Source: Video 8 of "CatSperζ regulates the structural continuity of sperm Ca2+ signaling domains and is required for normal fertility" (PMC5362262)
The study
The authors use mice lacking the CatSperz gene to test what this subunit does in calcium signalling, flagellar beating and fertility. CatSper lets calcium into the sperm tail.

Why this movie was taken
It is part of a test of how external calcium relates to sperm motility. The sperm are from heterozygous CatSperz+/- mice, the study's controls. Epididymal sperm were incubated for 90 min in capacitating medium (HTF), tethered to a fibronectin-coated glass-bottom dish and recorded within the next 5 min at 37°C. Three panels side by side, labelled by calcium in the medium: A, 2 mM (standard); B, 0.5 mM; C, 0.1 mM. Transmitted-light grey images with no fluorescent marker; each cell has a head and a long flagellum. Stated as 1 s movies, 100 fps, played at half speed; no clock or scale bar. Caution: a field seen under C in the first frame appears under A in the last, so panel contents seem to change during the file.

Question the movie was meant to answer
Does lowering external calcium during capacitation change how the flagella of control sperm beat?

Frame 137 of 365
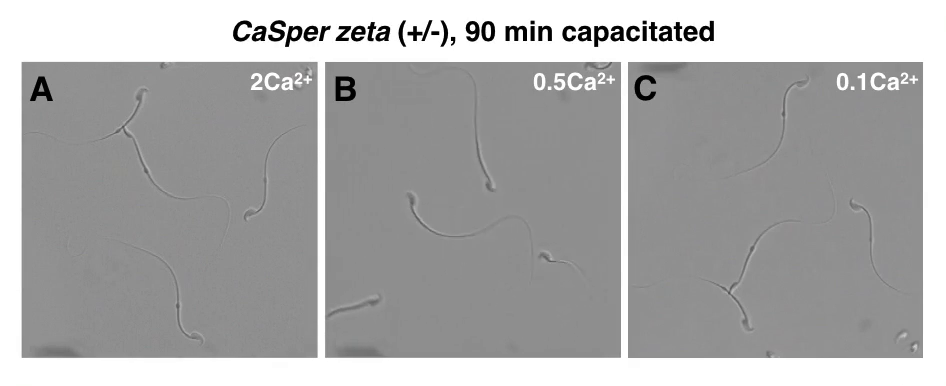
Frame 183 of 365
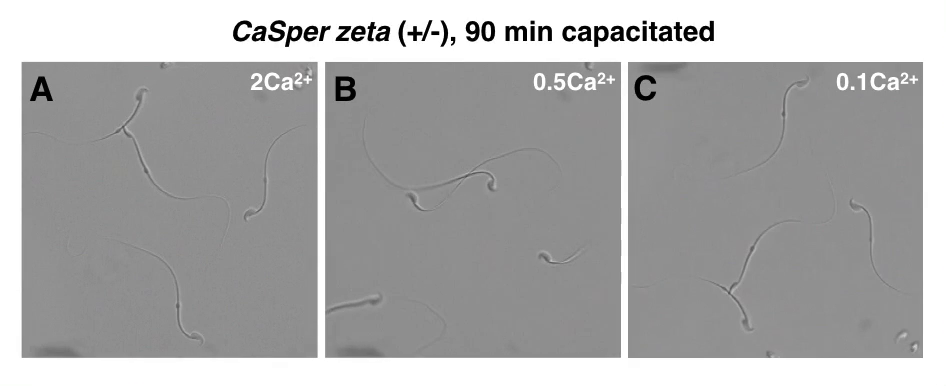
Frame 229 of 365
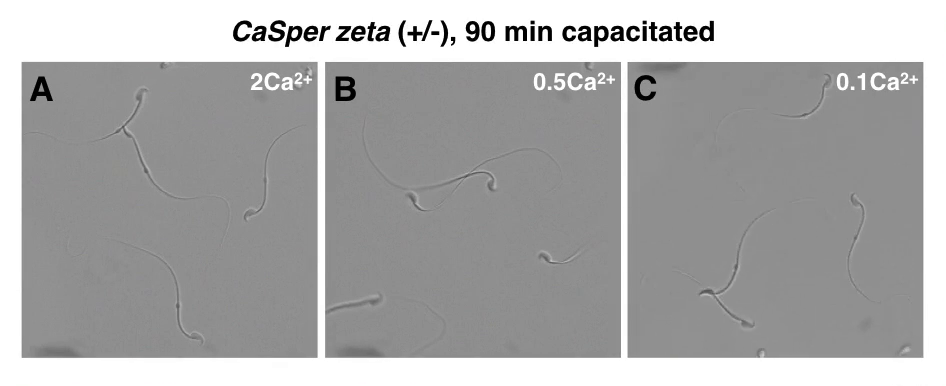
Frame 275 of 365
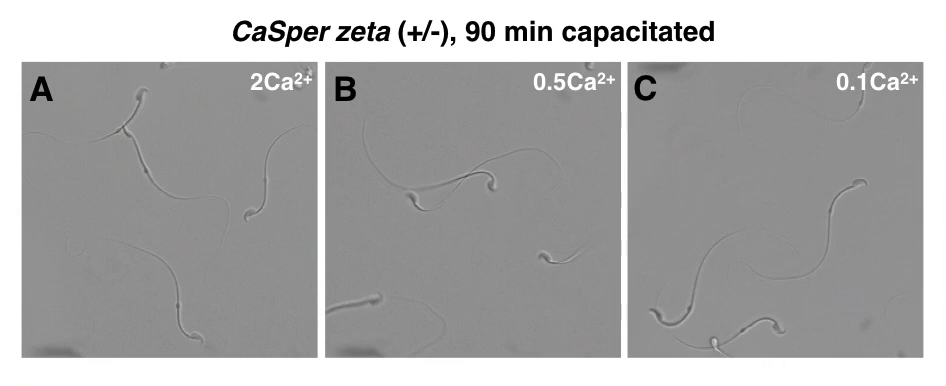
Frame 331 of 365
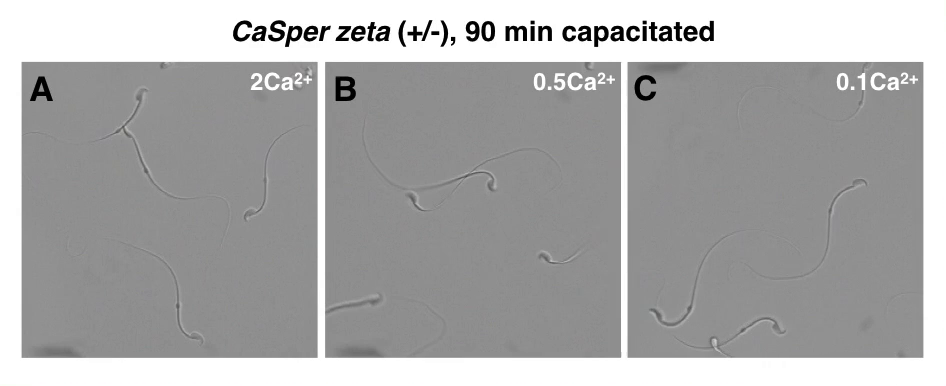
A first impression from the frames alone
Heads travel over the glass at 0.1 mM but mostly stay anchored at 0.5 and 2 mM. The notes report sliding only for the pair's upper cell, but the sheets show all four 0.1 mM cells changing head position. The pair's upper cell moves furthest. Its partner advances the opposite way by most of a midpiece length, mainly after frame 249. The top cell leaves through the field edge, and the lone cell creeps steadily. In the 0.5 mM field the three clear heads stay almost in place, and at 2 mM only the upper cell clearly shifts. The directions differ between cells, which argues against simple stage drift. Integrin-type adhesion to fibronectin is known to need divalent cations, so low calcium may weaken the tether; this link is inference. It matters because a looser tether itself changes beat rate and waveform, so calcium and tether stiffness would be confounded. Dish-to-dish differences are an alternative.

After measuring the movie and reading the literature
Sperm slip loose in one low-calcium field
In the one low-calcium field shown, all four clear mouse sperm that should be held by the head move forward over the dish, against one of three at normal calcium and none of three in between, but one field cannot show that calcium is the cause.

The tests that would settle the cause could not be run: there is only one 0.1 mM field, no calcium add-back and no other coating. What follows supports a description of one field, not a calcium effect.

Tethered sperm should pivot about a fixed head. Each panel here plays once, for about 61 frames, and is otherwise frozen. In the 0.1 mM field, 4 of 4 clear cells moved more than 20 panel pixels: 80, 32 and 22 by tracking, and about 40 by eye for one that left the field. At 0.5 mM it was 0 of 3 (3-8 pixels), and at 2 mM 1 of 3. The classes overlap: the 2 mM mover, about 25 pixels, went farther than the slowest 0.1 mM cell.

The motion looks like swimming. Cells go head-first in different directions, no common shift accounts for them, and over the first 30 frames one head shows 2 pixels net while its neighbour moves 37. That still head later slips too.

In Videos 2, 3, 7 and 10, 0 of 34 tracked heads exceeded 20 pixels, but only four of these match the genotype, calcium and treatment of panel A, so the matched control is 1 of 7. Magnification was not matched and some tracks were poor. Video 9A drifts as a whole and was set aside.

The cause is open. Calcium-weakened adhesion is plausible (about 20%). Against it, 0.5 mM shows no step, one 2 mM cell slips, and mouse sperm have been shown tethered without added calcium and with EGTA, though not on fibronectin. A more progressive beat could pull cells free, but head-angle periods overlap at 0.5 and 0.1 mM, and 0 of 12 uncapacitated control tracks passed the cut-off. I favour ordinary loose tethering, worse in this dish (about 60%). It is known in mouse sperm, and albumin, present in this medium, is reported to reduce adherence; but albumin alone does not explain a difference between panels.

The paper says low calcium did not significantly alter the waveform. Its Figure 6 supplement 1C overlays two beats; two 0.1 mM heads appear as smears, unremarked. The nearest known work, PMC4354980, already describes transient attachment and release; what is left is this small count. The 0.1 mM traces come from cells less firmly held than most others, but an effect on beat rate is not shown. Head displacement in many dishes, with calcium restored and a polylysine coating, would decide.

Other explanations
1. Low calcium weakens adhesion to fibronectin (first reader), about 20%. For: 4/4 v 1/6. Against: no step at 0.5 mM (0/3); one 2 mM cell slips; mouse sperm were shown tethered without added calcium and in 1 mM EGTA, though in counting chambers, not on fibronectin, and their tether strength was not measured; 0.2 mM MgCl2 remains. Untested.
2. A more progressive beat at low calcium pulls cells free, about 12%. For: motion is head-first by eye. Against: head-angle periods overlap at 0.5 mM (8.9-9.1 frames for the clear cells) and 0.1 mM (7.5-9.1); 0 of 12 uncapacitated control tracks exceeded 20 px. Waveform symmetry was not measured.
3. Pushing within the entangled pair, about 5%: could explain the partner's late slip, not the lone or top cell.
4. Drift or flow, about 3% as main cause: divergent directions, one nearly still head. A small contribution is not excluded, and whole-field drift does occur in Video 9A.
5. Mislabelled panel: the file does mix panel contents, so the label is trusted, not proved; Fig. 6 supplement 1C gives the same field the 0.1 label.

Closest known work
NEAREST, opened: PMC4354980. Same: mouse sperm loosely tethered at the head base, spontaneous release and re-attachment, tethered duos, tethering in calcium-free and EGTA media, less adherence with BSA. Differs: no calcium series of head displacement, no fibronectin; the authors decline to quantify how common each behaviour is. Left as new: only the count in one field, 4/4 at 0.1 mM v 0/3 and 1/3.
Opened: PMC5134015, a model of sperm on adhesive surfaces in which hyperactivation tugs on adhesions, the opposite direction from low-calcium release. PMC10879342, head-tethered CatSper1-null and BAPTA-treated sperm; no slipping in the passages read.
Abstract only: PMC5680276, tethered human sperm rotate about the tether; PMC9019019 and PMC6925244, hyperactivation or CatSper in release of pig sperm, opposite direction; PMC4094514, cations modulate attachment strength in other cells.

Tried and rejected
Single common drift vector. Splice or frozen-frame artefact within the run. My first impression that Video 7 null cells slide at 2 mM: they pivot. Tracks A_up, C_up, 7A_4 and Video 2 cell 6 had low scores; positions for A_up, C_up and 7A_4 were checked by eye. Beat-period difference between 0.5 and 0.1 mM: ranges overlap, so confounding of beat rate by the tether is not shown. At 2 mM the period estimates (33 and 4.4 frames) are unreliable: 33 is the edge of the search band and 4.4 may be a harmonic. A head-like object at the lower edge of C also changes position but was not counted.

